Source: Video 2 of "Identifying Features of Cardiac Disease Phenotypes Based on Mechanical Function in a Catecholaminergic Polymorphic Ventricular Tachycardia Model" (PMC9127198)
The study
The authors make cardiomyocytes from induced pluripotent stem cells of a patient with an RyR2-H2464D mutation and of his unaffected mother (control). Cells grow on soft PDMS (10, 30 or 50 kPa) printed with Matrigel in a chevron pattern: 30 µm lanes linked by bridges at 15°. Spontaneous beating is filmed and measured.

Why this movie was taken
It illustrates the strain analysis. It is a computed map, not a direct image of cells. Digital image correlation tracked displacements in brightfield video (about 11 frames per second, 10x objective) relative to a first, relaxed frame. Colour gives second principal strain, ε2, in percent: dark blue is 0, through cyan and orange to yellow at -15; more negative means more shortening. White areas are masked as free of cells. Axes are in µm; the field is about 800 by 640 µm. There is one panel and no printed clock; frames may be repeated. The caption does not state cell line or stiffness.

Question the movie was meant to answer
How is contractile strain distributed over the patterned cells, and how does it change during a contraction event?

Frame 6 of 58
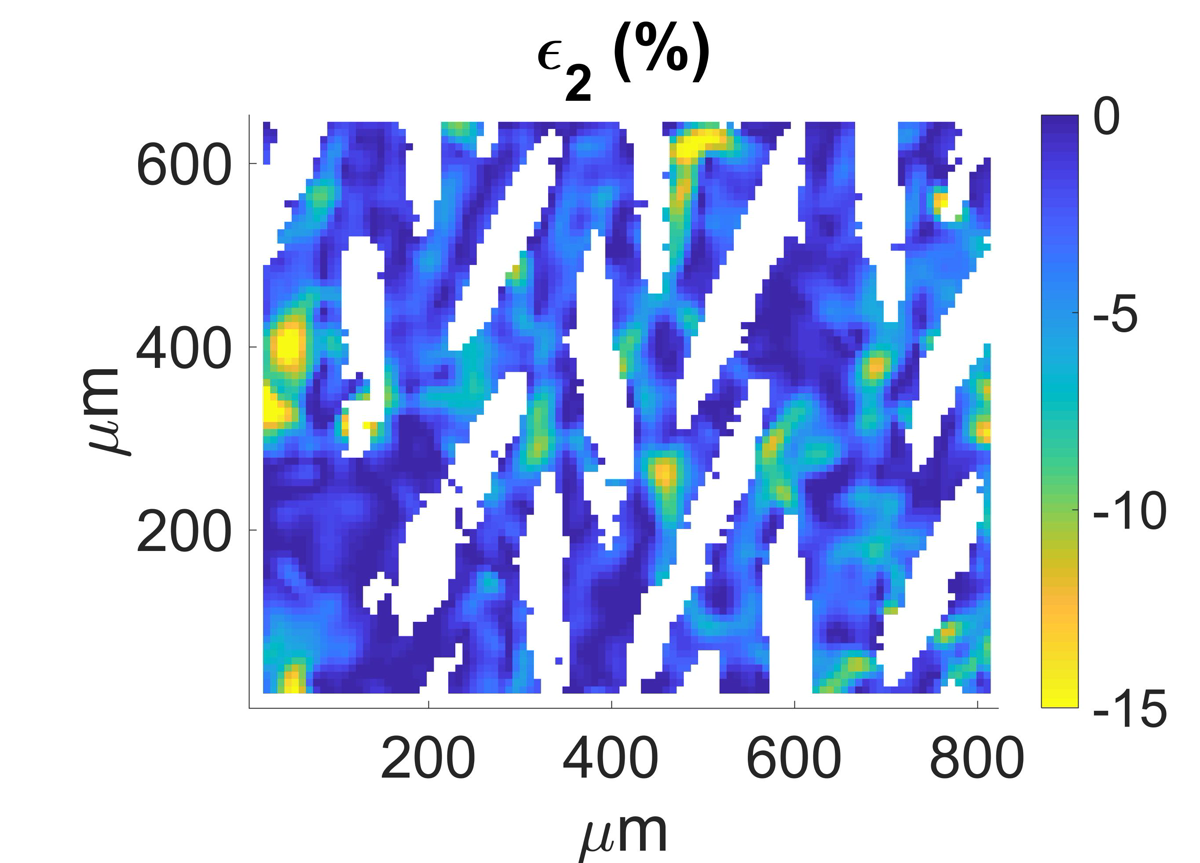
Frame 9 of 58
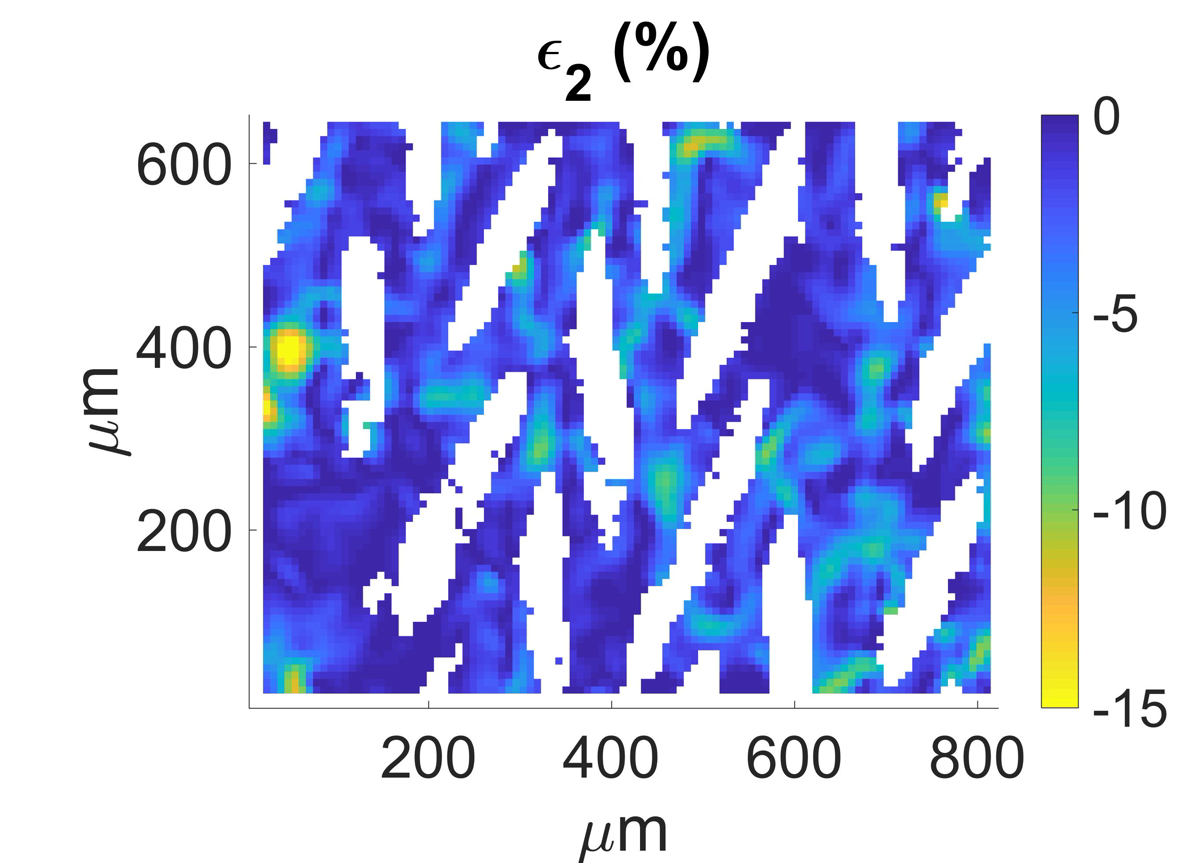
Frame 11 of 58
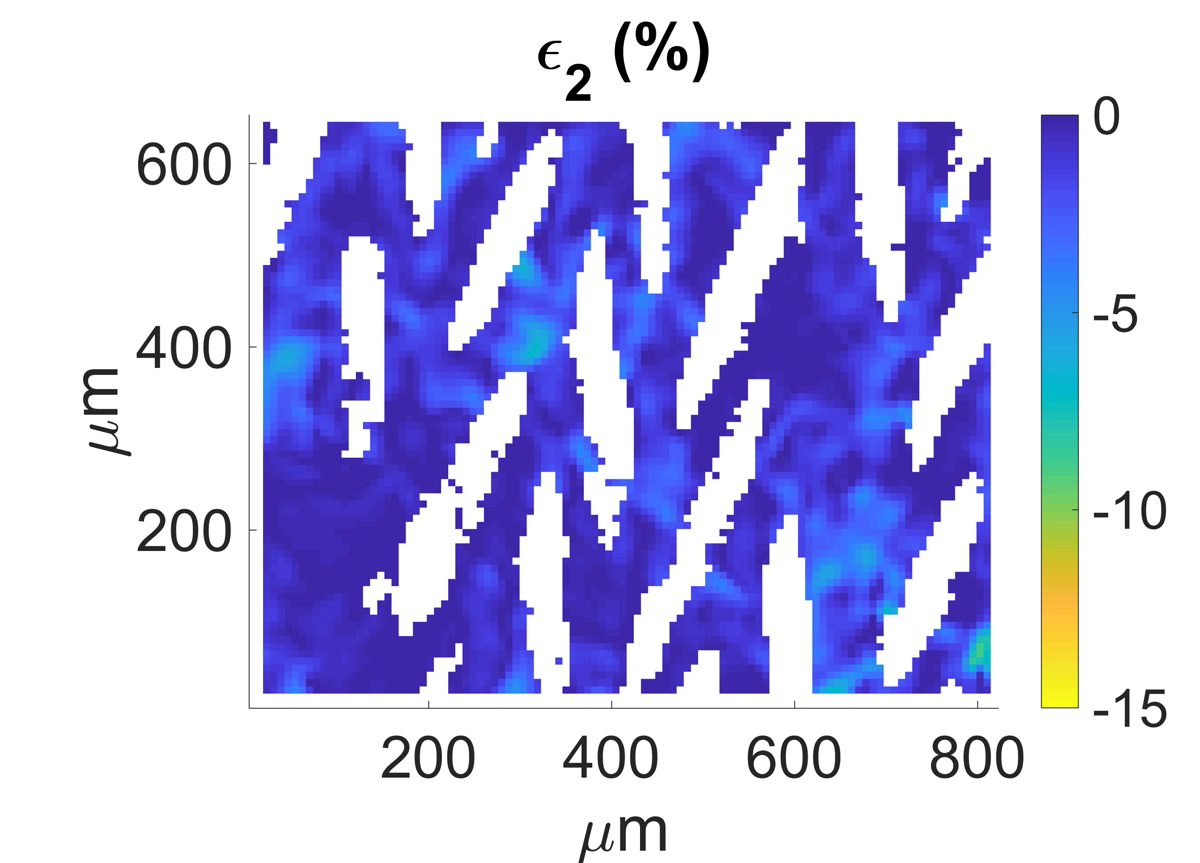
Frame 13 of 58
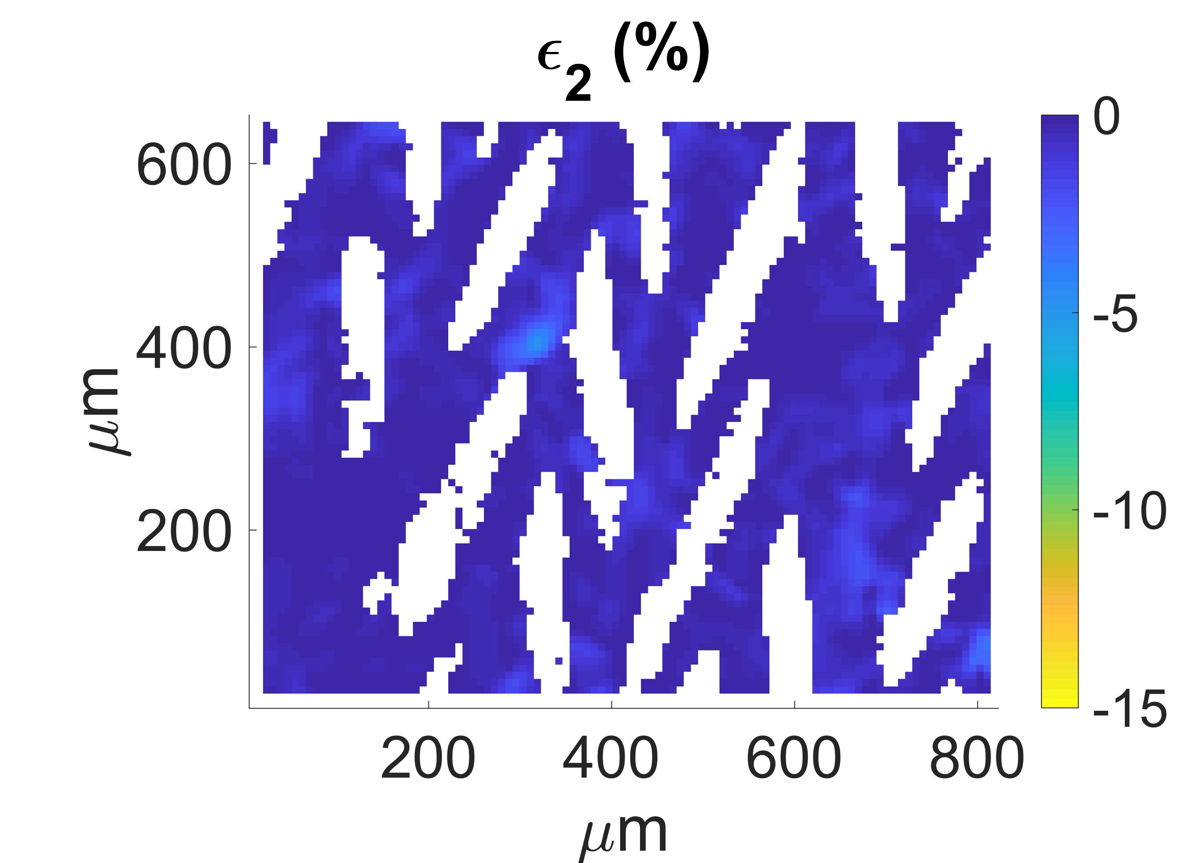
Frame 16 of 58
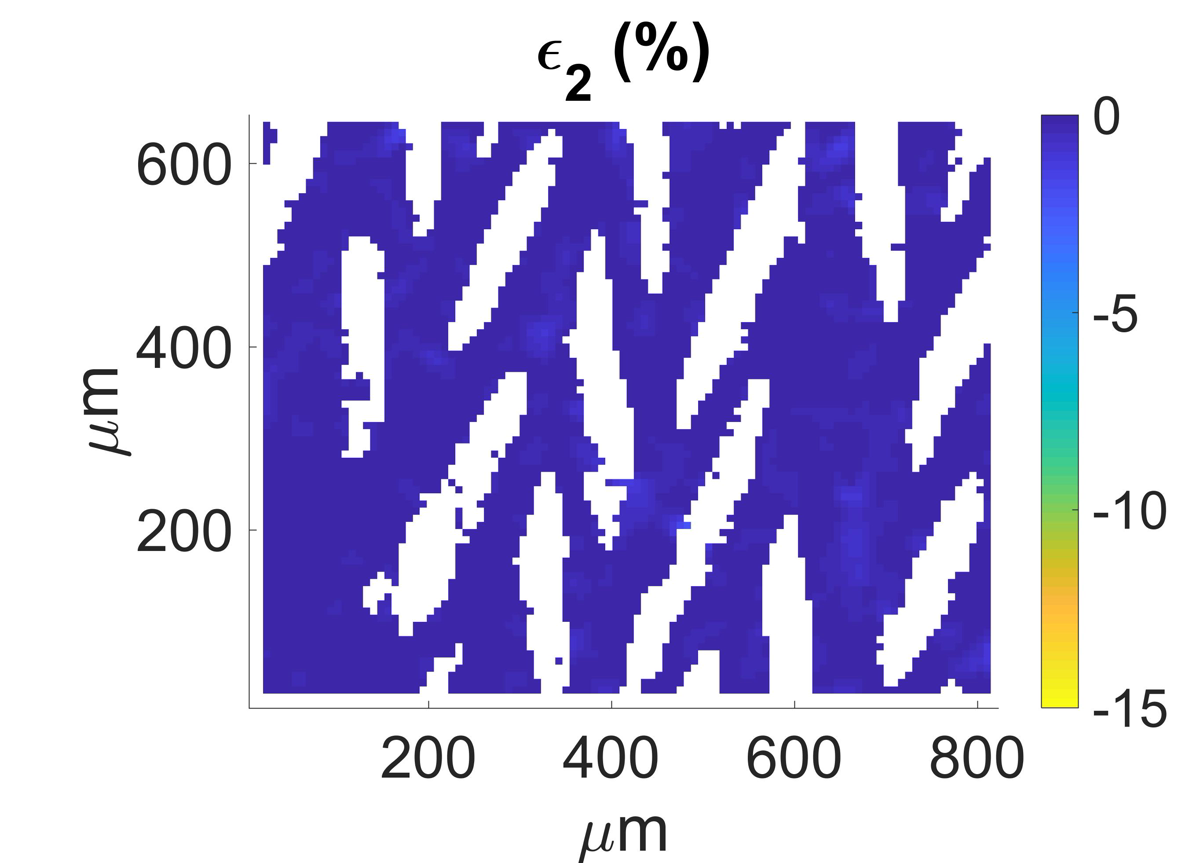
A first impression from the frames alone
One site reaches its greatest shortening after its neighbours have let go (post-systolic shortening). Seen: this site shortens only modestly while the network is at its peak (frames 5-8). It then deepens to a core near 6-7% at frames 11-12, when most of the network is nearly re-lengthened, and fades smoothly by frame 16. Earlier notes report the same lag in all three beats, so it belongs to the site. Known: in whole hearts, late shortening after neighbours relax marks weak or slowly relaxing segments. Inference: these cells are probably restrained during the beat and shorten once unloaded, because they still hold calcium or attached cross-bridges. A passive elastic rebound is less likely because shortening outlasts the neighbours' release by several frames. If these are control cells, as the match to Supplementary Video 1 suggests, such a site could be mistaken for a disease-like slow-relaxation phenotype.

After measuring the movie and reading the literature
A patch of heart cells shortens late
In one film of control human heart cells, one junction about 50 µm long reached its greatest shortening as its neighbours relaxed in 3 of 3 beats, after being partly stretched along one direction while they contracted.

The tests that would settle the cause (calcium, voltage, force, cutting the link, a second sample) could not be run. What follows is one site in one control field, over three beats.

Heart muscle cells in series pull on one another, so a weak segment may lengthen while its neighbours shorten, then shorten when they let go. The first reader suspected such a segment. Its late peak is real: in 3 of 3 beats the strain at about (318,407) µm is deepest about ten frames into the beat, -5.4, -5.3 and -5.3% in a 20 µm disc, when the field average has fallen to about 37% of its peak. The map alone makes a modest case, because the disc already reads -4.4 to -4.7% at plateau.

Supplementary Video 1 is the raw film of the same field, twelve frames offset, labelled control, 10 kPa. Tracked independently, the site goes from -1.2% to -3.0%, and the axis of shortening turns from about 55° to 111-117°. The published strain has no direction and joins these two deformations. Of nine feature pairs at or beside the site, six reach their minimum late and below rest, and four of those six were stretched at plateau. The best pair goes from +2.8 to -2.9% in three beats and 18 of 18 tracking variants.

Several results go the other way. Three of the nine pairs show no late deepening. The stretch appears in one of four directions tested, late deepening in all four. My tracking correlates only 0.52-0.56 with the published map, and differs about fourfold in plateau strain at the site. One of five pairs elsewhere shows a weaker similar swing. The site is not unique in the map.

Shortening starts as the lanes above and below release, and residual displacement converges on the site until about frame 14. I infer that its tension outlasts its neighbours' by about 0.2 s (about 0.6 likely). Passive compression remains possible, since the lower lane swings past rest. Weak, slow and late-activated cells cannot be told apart; lingering calcium or cross-bridges is untested.

The paper's four figures, text and supplement give field averages and one peak map only. The nearest opened paper, PMC9299844, reports local multiphasic contraction on rigid but not soft substrates. What is left as new is small: a signed, beat-fixed, late-shortening site on a soft substrate. That such sites mimic disease is speculation; the practical caution is that directionless strain can hide stretch.

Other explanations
1. Passive compression as neighbours re-lengthen out of step: about 0.25. For: points below the site swing from -1.7 to +1.3 µm (y 360), and the region just south is still stretched +2 to +3% at frames 11-12. Against: the residual at frames 12-14 centres on the site when most neighbours are near rest. No force readout, so not excluded.
2. Late electrical activation (within the active 0.6): about 0.15. For: the best pair shows no early shortening. Against: shortening is tied to the neighbours' release, and a delay of about 0.6-0.7 s is long for a connected lane. No voltage or calcium; 11 fps.
3. Focus or phase-contrast change: about 0.07. For: dark streaks beside the core deepen near Video 1 frames 20-24. Against: match scores stay at or above 0.82 in the beats printed and landmarks themselves move.
4. Artefact of image correlation, mask or reference: about 0.05 for the late peak. Against: other algorithm, two references, landmarks, 3 beats. For: moderate agreement with the published map (0.52-0.56) and a fourfold gap in plateau e2 at the site, so plateau amplitude is method-dependent.

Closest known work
Nearest opened: PMC9299844 (passages): hiPSC-CM monolayers on rigid surfaces show multiphasic local contraction despite uniform action potentials, with a model blaming cell-to-cell differences. Same: mechanical competition between unequal cells. Differs, and what is left as new: a signed stretch-then-late-shortening at a fixed site on a soft (10 kPa) substrate, where that paper reports only simple twitches (its hydrogel was 22 kPa).
- PMC13574337 (opened, passages): sarcomere tug-of-war with elongation beyond rest, often at the end of contraction; largely stochastic and sub-cellular, whereas this site repeats over 3 beats at about 50 µm.
- PMC12141862 (opened, passages): image-correlation study of hiPSC-CMs; regional amplitude heterogeneity, no late site in passages read.
- PMC13492994 (opened, passages): microbundle synchrony metrics; no such site in passages read.
- Whole-heart post-systolic shortening: PMC9409501, PMC7775100, PMC8891405 (not opened, abstracts only); PMC10716988 (not opened, abstract only).

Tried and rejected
- Artefact: re-tracked with another algorithm, two references, three landmark sizes; rejected for the late peak, not for the plateau amplitude.
- Systolic stretch of the whole site: rejected; 1 of 4 directions and 4 of 9 pairs with late shortening.
- Uniqueness: rejected. The published map gives 5-6 late-deepening clusters per beat, the largest (42-49 nodes) near (635,168); that one did not reappear in my signed scan, which instead shows smaller ones near (540,149), (734,415) and (241,619) in one or more directions, beat 1 only.
- Generality from these: not claimed.
- Radius-12 tracking output was truncated and is not used; beat-3 pair distances were truncated in a check, so the 6-of-9 count covers beats 1 and 2.
- Several searches found no in vitro report directly matching.

